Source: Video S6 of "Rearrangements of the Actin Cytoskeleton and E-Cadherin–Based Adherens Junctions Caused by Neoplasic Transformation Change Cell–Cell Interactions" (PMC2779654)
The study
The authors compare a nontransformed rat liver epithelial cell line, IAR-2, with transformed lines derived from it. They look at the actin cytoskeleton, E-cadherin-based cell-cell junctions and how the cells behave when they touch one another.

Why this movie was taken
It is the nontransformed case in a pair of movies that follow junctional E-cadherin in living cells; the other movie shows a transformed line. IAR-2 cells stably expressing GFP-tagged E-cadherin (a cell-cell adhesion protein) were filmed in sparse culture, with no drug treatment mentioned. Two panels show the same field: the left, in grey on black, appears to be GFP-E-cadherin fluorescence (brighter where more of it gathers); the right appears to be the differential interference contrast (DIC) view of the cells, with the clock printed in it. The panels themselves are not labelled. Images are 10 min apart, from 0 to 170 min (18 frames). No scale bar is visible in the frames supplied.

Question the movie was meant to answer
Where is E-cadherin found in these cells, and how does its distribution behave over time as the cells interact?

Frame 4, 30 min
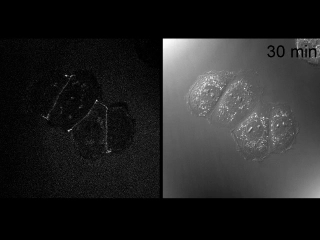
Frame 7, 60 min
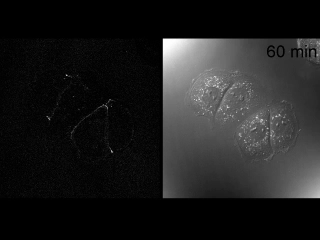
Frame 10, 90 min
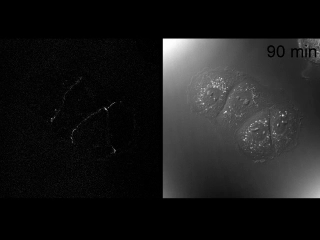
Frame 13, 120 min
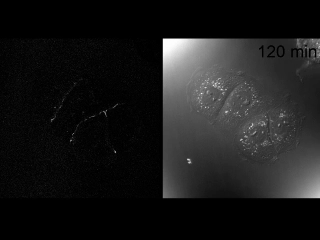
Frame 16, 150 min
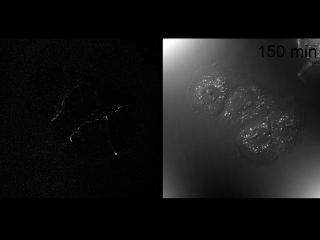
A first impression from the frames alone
The lower-left cell's nucleus appears to swing one way and then back, by tens of degrees. In DIC this nucleus holds a rod and a round body. The rod is steeply tilted at 0-40 min, flattens to nearly horizontal at 70-80 min, then tilts again by 120-170 min. The round body moves with it: level with or above the rod's centre at 0-40 min, clearly below it at 70-90 min, and level or above it again by 120-170 min. Two landmarks turning together suggest that the whole nucleus rotates and returns, rather than one nucleolus changing shape. The lower pair's junction tilts modestly early and does not return in the same way, so turning of the whole field or cell pair is a poor explanation. Known from other cells: nuclei can rotate when actin flow or microtubule motors exert unbalanced torque. The turn spans the period when the three-cell vertex forms and its new branch grows. Guess: making a contact on one side briefly unbalances the forces on the nucleus. None of the notes describes this.

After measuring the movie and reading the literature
A liver cell nucleus turns, then swings back
In one of four filmed rat liver epithelial cells, the nucleus turned about 40 degrees clockwise in about 40 minutes and later turned back; nuclear rotation is already known, and nothing here shows that touching a neighbour caused it.

What could not be tested comes first. There is no z-stack, no envelope or chromatin label, no perturbation, and only one large event. Cause is therefore open.

The first reader saw the lower-left cell's nucleus swing one way and come back. That is in the pixels, in 1 of 4 nuclei in this movie and 1 of 9 measured across three movies. The nucleus contains a rod and a round body, probably nucleoli. The line joining them lies 15-21 degrees above horizontal for 30 min, falls to about 27 below at 70-100 min, and ends at 19-25 above. The rod's own axis makes the same journey (r = 0.96), at a nearly fixed offset. A faint third dot keeps its place by eye. A template tracker that needs only a starting centre found a 42-degree clockwise turn and a full return, and recovered synthetic rotations to 0.3 degrees.

The motion is not the field's. The other three nuclei range over 15-20 degrees and the lower pair's junction tilts the opposite way. Separation of the bodies shows no systematic shortening, though it dips to 7.6 px at 100 min, so out-of-plane tilt is unlikely but not excluded.

The suggested cause, contact formation, is not supported. The junction branch grows during the outward swing, but the main return step at 100-110 min matches no visible junction event. In Video S1, a stable island of the same line, one nucleus turns about 50 degrees without a new contact. In S4 a nucleus beside a forming contact turned only 7 degrees, in 20 min. So 2 of 9 nuclei turned by more than 40 degrees, one of them with no new contact.

The reversal is not wholly singular either: the right nucleus in S6 and the lower-left nucleus in S1 made smaller turns, about 12-20 degrees, and came most of the way back. That fits an ordinary fluctuating torque, of which this is the largest example here. Whether cytoplasm turned with the nucleus could not be decided.

The source paper never mentions nuclei or rotation; its figure of this field is used only for junctions. The nearest paper opened reports Caco-2 nuclei rotating persistently at about 50 degrees per hour through actomyosin, a comparable speed. What is left as new is one reversing swing in one IAR-2 nucleus. My searches found no such report but had poor recall.

Verdict: real rotation with reversal, a new case of a known behaviour, cause unknown. Nuclear tracking at 1 min with z-stacks, in many IAR-2 cells with and without new contacts, would decide it.

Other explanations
1. New contact unbalances the torque (first reader's guess), about 0.1. For: the junction branch appears at about 40-60 min and lengthens while the nucleus turns; the right nucleus, in a cell of the same pair, also made a small earlier out-and-back turn. Against: 1 event; the fast return at 100-110 min matches no visible junction event; an S1 nucleus turned about 50 deg with no new contact; the S4 nucleus beside a forming contact turned 7 deg, though in only 20 min; the right and upper-right nuclei stayed within 20 deg.
2. Turning of the field or cell pair, <0.03. Against: the other nuclei and the junction do not follow.
3. Out-of-plane tilt or focus change, about 0.08. For: the rod dims around 70-100 min and spacing dips to 7.6 px at 100 min. Against: no systematic shortening, and the rod axis turns by the same angle. No z-stack.
4. Nucleoli moving inside a still nucleus, about 0.05. Against: matching turns of rod and line and, by eye, a third dot. The envelope was not tracked.
5. DIC shear altering the rod's apparent angle, <0.02. Against: the line between separate bodies gives the same turn.
6. Cytoplasm turning with the nucleus: undecided. Vesicle ring correlations were weak (0.30-0.67) with no consistent matching shift; vesicles rearrange too much in 10 min for a real negative.

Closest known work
PMC12387757 (opened, passages read), nearest: nuclei of singly isolated Caco-2 epithelial cells rotate in DIC at about 50 deg/h, always clockwise, with the cytoplasm, driven by actin and myosin II; after division, rotation resumes in two-cell colonies. Same: epithelial, DIC landmarks, similar speed (here about 40 deg in 40 min). Differs: theirs persists in one direction. It also cites MDCK nuclei rotating in either direction, and rotation in fibroblasts, melanophores and myoblasts.
PMC6237597 (opened, passages read): states rotational motion of nuclei in Caco-2 cells forming a confluent epithelium; no reversal in the passages read.
Left as new: one reversing swing in one IAR-2 nucleus.
From memory only, not retrieved: Levy and Holzbaur 2008 (dynein, fibroblasts); Kumar et al. 2014 (actomyosin). Leads only.
Searches found no report of contact-triggered or reversing nuclear rotation, but most hits were off topic, so this is weak evidence of absence.

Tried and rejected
Vesicle-ring rotation as a test of cytoplasmic co-rotation: uninformative. Automatic junction angle: noisy where the junction is faint and curved, used only to show that it does not follow the nucleus. S7 nuclei: cells move and deform too much, inspected only. S2: low-magnification view, not tracked. Figure 5A as an independent angle measurement: too small.

